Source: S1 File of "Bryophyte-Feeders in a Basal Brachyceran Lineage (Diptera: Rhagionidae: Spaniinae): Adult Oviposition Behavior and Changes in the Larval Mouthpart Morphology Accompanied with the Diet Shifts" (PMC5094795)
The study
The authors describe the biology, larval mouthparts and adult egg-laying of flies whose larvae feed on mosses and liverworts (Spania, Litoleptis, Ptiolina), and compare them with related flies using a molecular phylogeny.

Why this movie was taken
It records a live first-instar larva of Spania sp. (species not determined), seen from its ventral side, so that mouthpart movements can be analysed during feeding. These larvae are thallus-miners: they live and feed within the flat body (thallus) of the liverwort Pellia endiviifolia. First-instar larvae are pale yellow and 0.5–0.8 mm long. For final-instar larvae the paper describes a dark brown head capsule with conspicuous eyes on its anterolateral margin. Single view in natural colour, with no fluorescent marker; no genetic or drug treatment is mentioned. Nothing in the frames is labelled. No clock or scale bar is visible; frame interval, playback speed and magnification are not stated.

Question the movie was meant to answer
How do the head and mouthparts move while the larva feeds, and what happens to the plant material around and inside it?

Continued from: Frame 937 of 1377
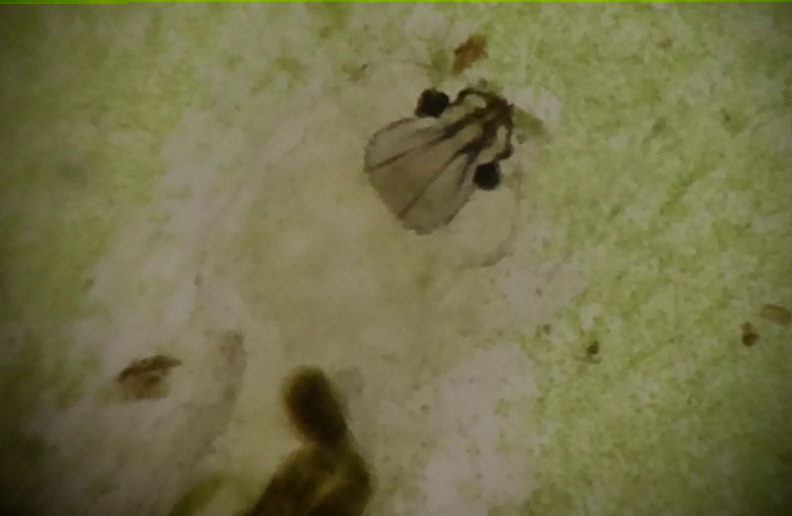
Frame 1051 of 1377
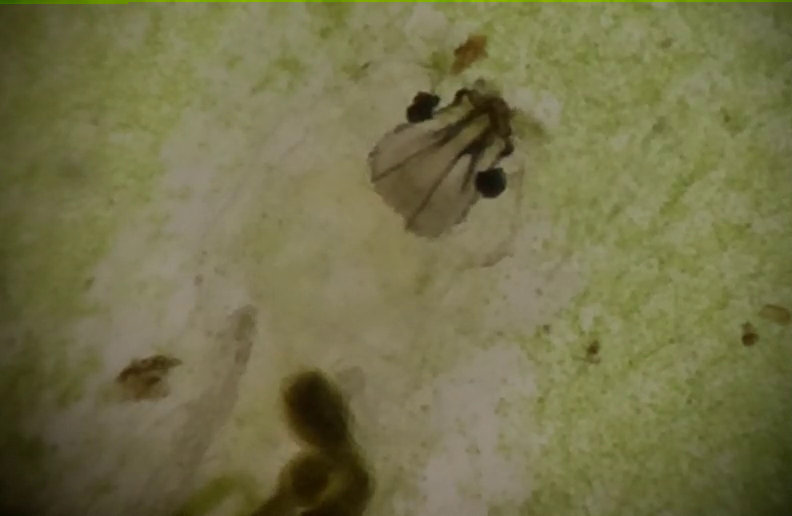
The larva resumes its brace strokes at the same *Pellia* cells after a quiet start. From mid-interval the eyes spread by about a tenth, come back together and spread again, and the mouthpart cluster ends more tightly packed, matching the earlier pairing. Late on, the capsule turns a few degrees and its rear corner becomes angular, so uneven muscle pull probably flexes or rolls it.

The midgut reshapes most. Its tip makes only slight back-and-forth movements, but late on a rounded dark lobe forms at its bend. Gut-wall contraction may be packing old food there, or a gut loop may be folding over itself; nothing arrives from the head to form it.

The pale tube moves forward, slips back while the head starts bracing, then advances again. The midgut tip recedes slightly during the first advance, so simple whole-body sliding again cannot explain both.

The pale gap beside the mouthparts persists without clearly enlarging. This supports lasting local damage or displacement, but I see no contents escape and no bolus swallowed.

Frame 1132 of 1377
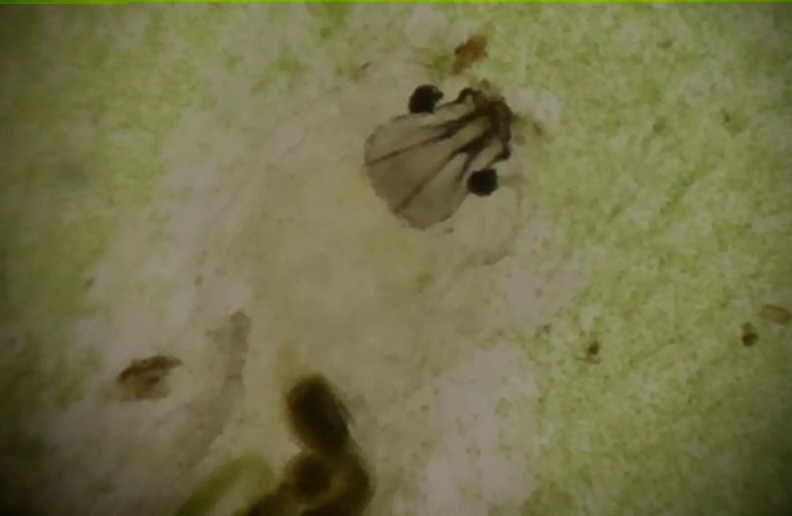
The larva completes one brace stroke and then levers its head. The eyes first draw together by about a tenth while the mouthpart pieces stand apart, and this is held. Late on, the eyes spread again and the mouthparts pack together as the capsule turns several degrees around them. The earlier pairing therefore holds, probably through one muscle action, with uneven muscle pull adding the turn.

Behind the head, the pale tube slides forward early and then withdraws during the eye hold, ending beaded. The faint patch on the midgut's other flank fades at about the same time, which partly revives the paired-gland idea, though a focus change could also hide it.

The midgut tip recedes slightly, the lighter green loop beside its bend comes further into view, and a faint haze returns ahead of the tip. This again fits gut contents or tissue shifting locally. The gap in the thallus persists without clear enlargement, and no bolus passes from head to gut.

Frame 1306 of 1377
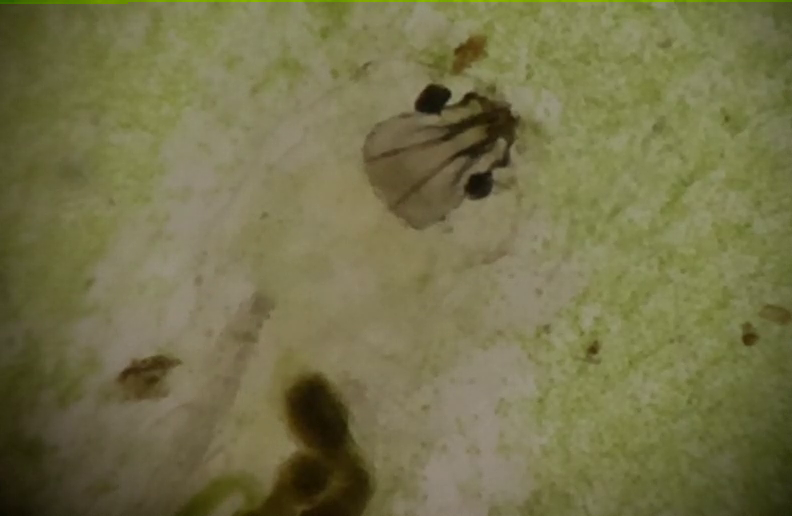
The larva repeats small bracing strokes at the same *Pellia* cells, at about the same rate as in its earlier runs. The eyes draw together and spread three times, by no more than a tenth of their spacing, while the rear margin hardly moves until late. By the end the line between the eyes has turned about eight degrees and the capsule about five, in two steps, and the mouthparts' side pieces stand clear although the eyes are near their wide spacing. That loosens my link between packed mouthparts and spread eyes: muscles probably control the two partly independently, with head roll adding to the effect. The larger turn of the eyes again fits flexible flanks.

The pale tube advances, slips back, then advances again, ending farther forward with a straighter tip. The faint patch on the midgut's other flank is clearest while the tube is withdrawn, which argues against paired glands moving in step.

The midgut tip barely shifts as the lighter loop beside its bend recedes, so its contents or coils move locally. The thallus gap persists without clear growth, and no bolus reaches the gut.

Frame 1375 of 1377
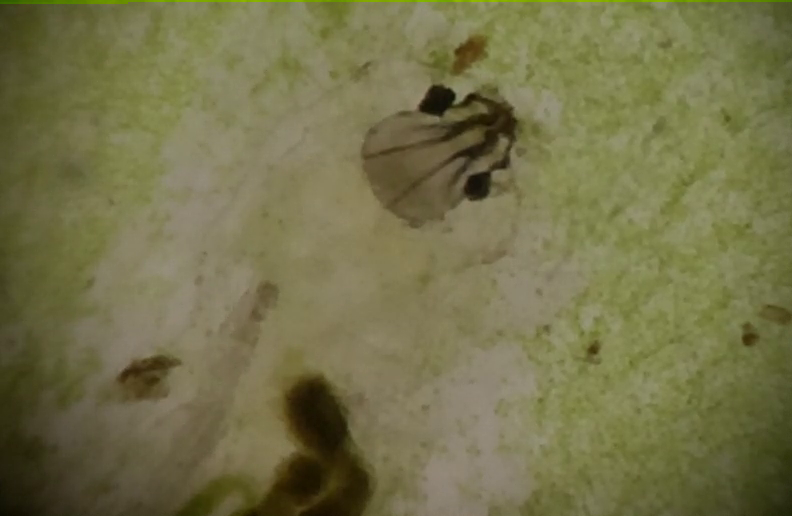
The larva makes one more turn and bracing stroke at the same *Pellia* cells and is still working them as the recording ends. It first swings its capsule about four degrees with its eyes held wide, then draws the eyes together by almost a tenth and partly spreads them again, swinging slightly back, its rear corner rounding. Turning and eye approach thus come one after the other, so uneven muscle pull probably flexes or rolls the thin capsule while a separate action draws in its soft flanks. The mouthpart cluster rearranges little, which again loosens its link to eye spacing.

The pale tube advances by about a twelfth of a head length, mostly before the eyes close, and stays forward through it. It thus keeps its own timing, and its salivary identity remains a guess. The midgut tip stays nearly put.

The thallus gap persists without clear growth, and no bolus reaches the gut. Overall, the movie shows repeated bracing and levering at one site, with a lasting loss of green tissue beside the mouthparts. The packed midgut points to earlier meals; intake of clear sap or fine material now could go unseen.

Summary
A *Spania* larva works one patch of *Pellia* thallus from within its mine. Its thin capsule, apparently braced by dark rods, rocks around mouthparts lodged near the same cells, probably under unequal pull of thoracic muscles. Until about frame 370 it strokes rhythmically, its eyes spreading and closing about every 50 frames, while the head turns roughly twenty-five degrees between 85 and 300. Part of that turn is lost and then regained, so the head ends about twenty-five degrees from its starting angle. The mouthparts advance about a tenth of a head length, much of it between 553 and 667.

Green tissue gathers at the mouthparts (421–553). After two quick strokes (553–607) the larva holds its head nearly still until about 970. In that hold a curved green rim forms, a pale gap opens beyond it (667–715) and widens back to the mouthparts (850–890), and the food-packed midgut rocks about every 48 frames. Bracing strokes then return and continue to the end, with the gap unchanged.

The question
The movie answers this partly. Head motion is clear: short pushes and withdrawals, sideways turns around lodged mouthparts, and eye approach and spreading (28–421, 553–607, 1009–1375). Mouthpart pieces pack and separate, but single mandible strokes cannot be resolved. Their link to eye spacing, strong at 607–667, loosens by 1306–1375.

Around the larva, tissue is first drawn together and then lost. Pigment beside the mouthparts rises by about a fifth by 520–607, then falls to about a seventh below its starting level by 890 and stays there. Neighbouring thallus does not darken to match, so tissue was probably removed or drawn under the head, although no contents were seen escaping. Inside, existing midgut contents shift and reshape, but no bolus travels from mouth to gut. Swallowing is not shown, although clear sap or fine material could pass unseen.

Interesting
1. The thallus loses its green while the head is held still, not during the strokes, and the midgut rocks most strongly at that time (667–890). The larva may loosen tissue with strokes and then hold and draw it in. The coincidence in time is clear; ingestion is a guess. Feeding on dye-loaded thallus would show whether the larva swallows during the hold.

2. The midgut rhythm does not follow eye movements, and the pale tube sways with it (667–937). Earlier, that tube slides by more than a quarter of a head length without following head strokes (154–211). Body-wall contraction or body fluid may drive both, or gut muscle may act itself, as peristalsis does in the *Drosophila* larval midgut [PMC2933646]. The tube may be a salivary gland, which dissection could settle; imaging isolated guts would test for intrinsic contraction.

3. The eyes shift relative to the rod-braced capsule (607, 667, 1306). Soft flanks may let the head deform while the mouthparts brace. I am moderately confident, because head roll still contributes. Simultaneous ventral and side views, with muscles mapped by confocal microscopy, would separate them.

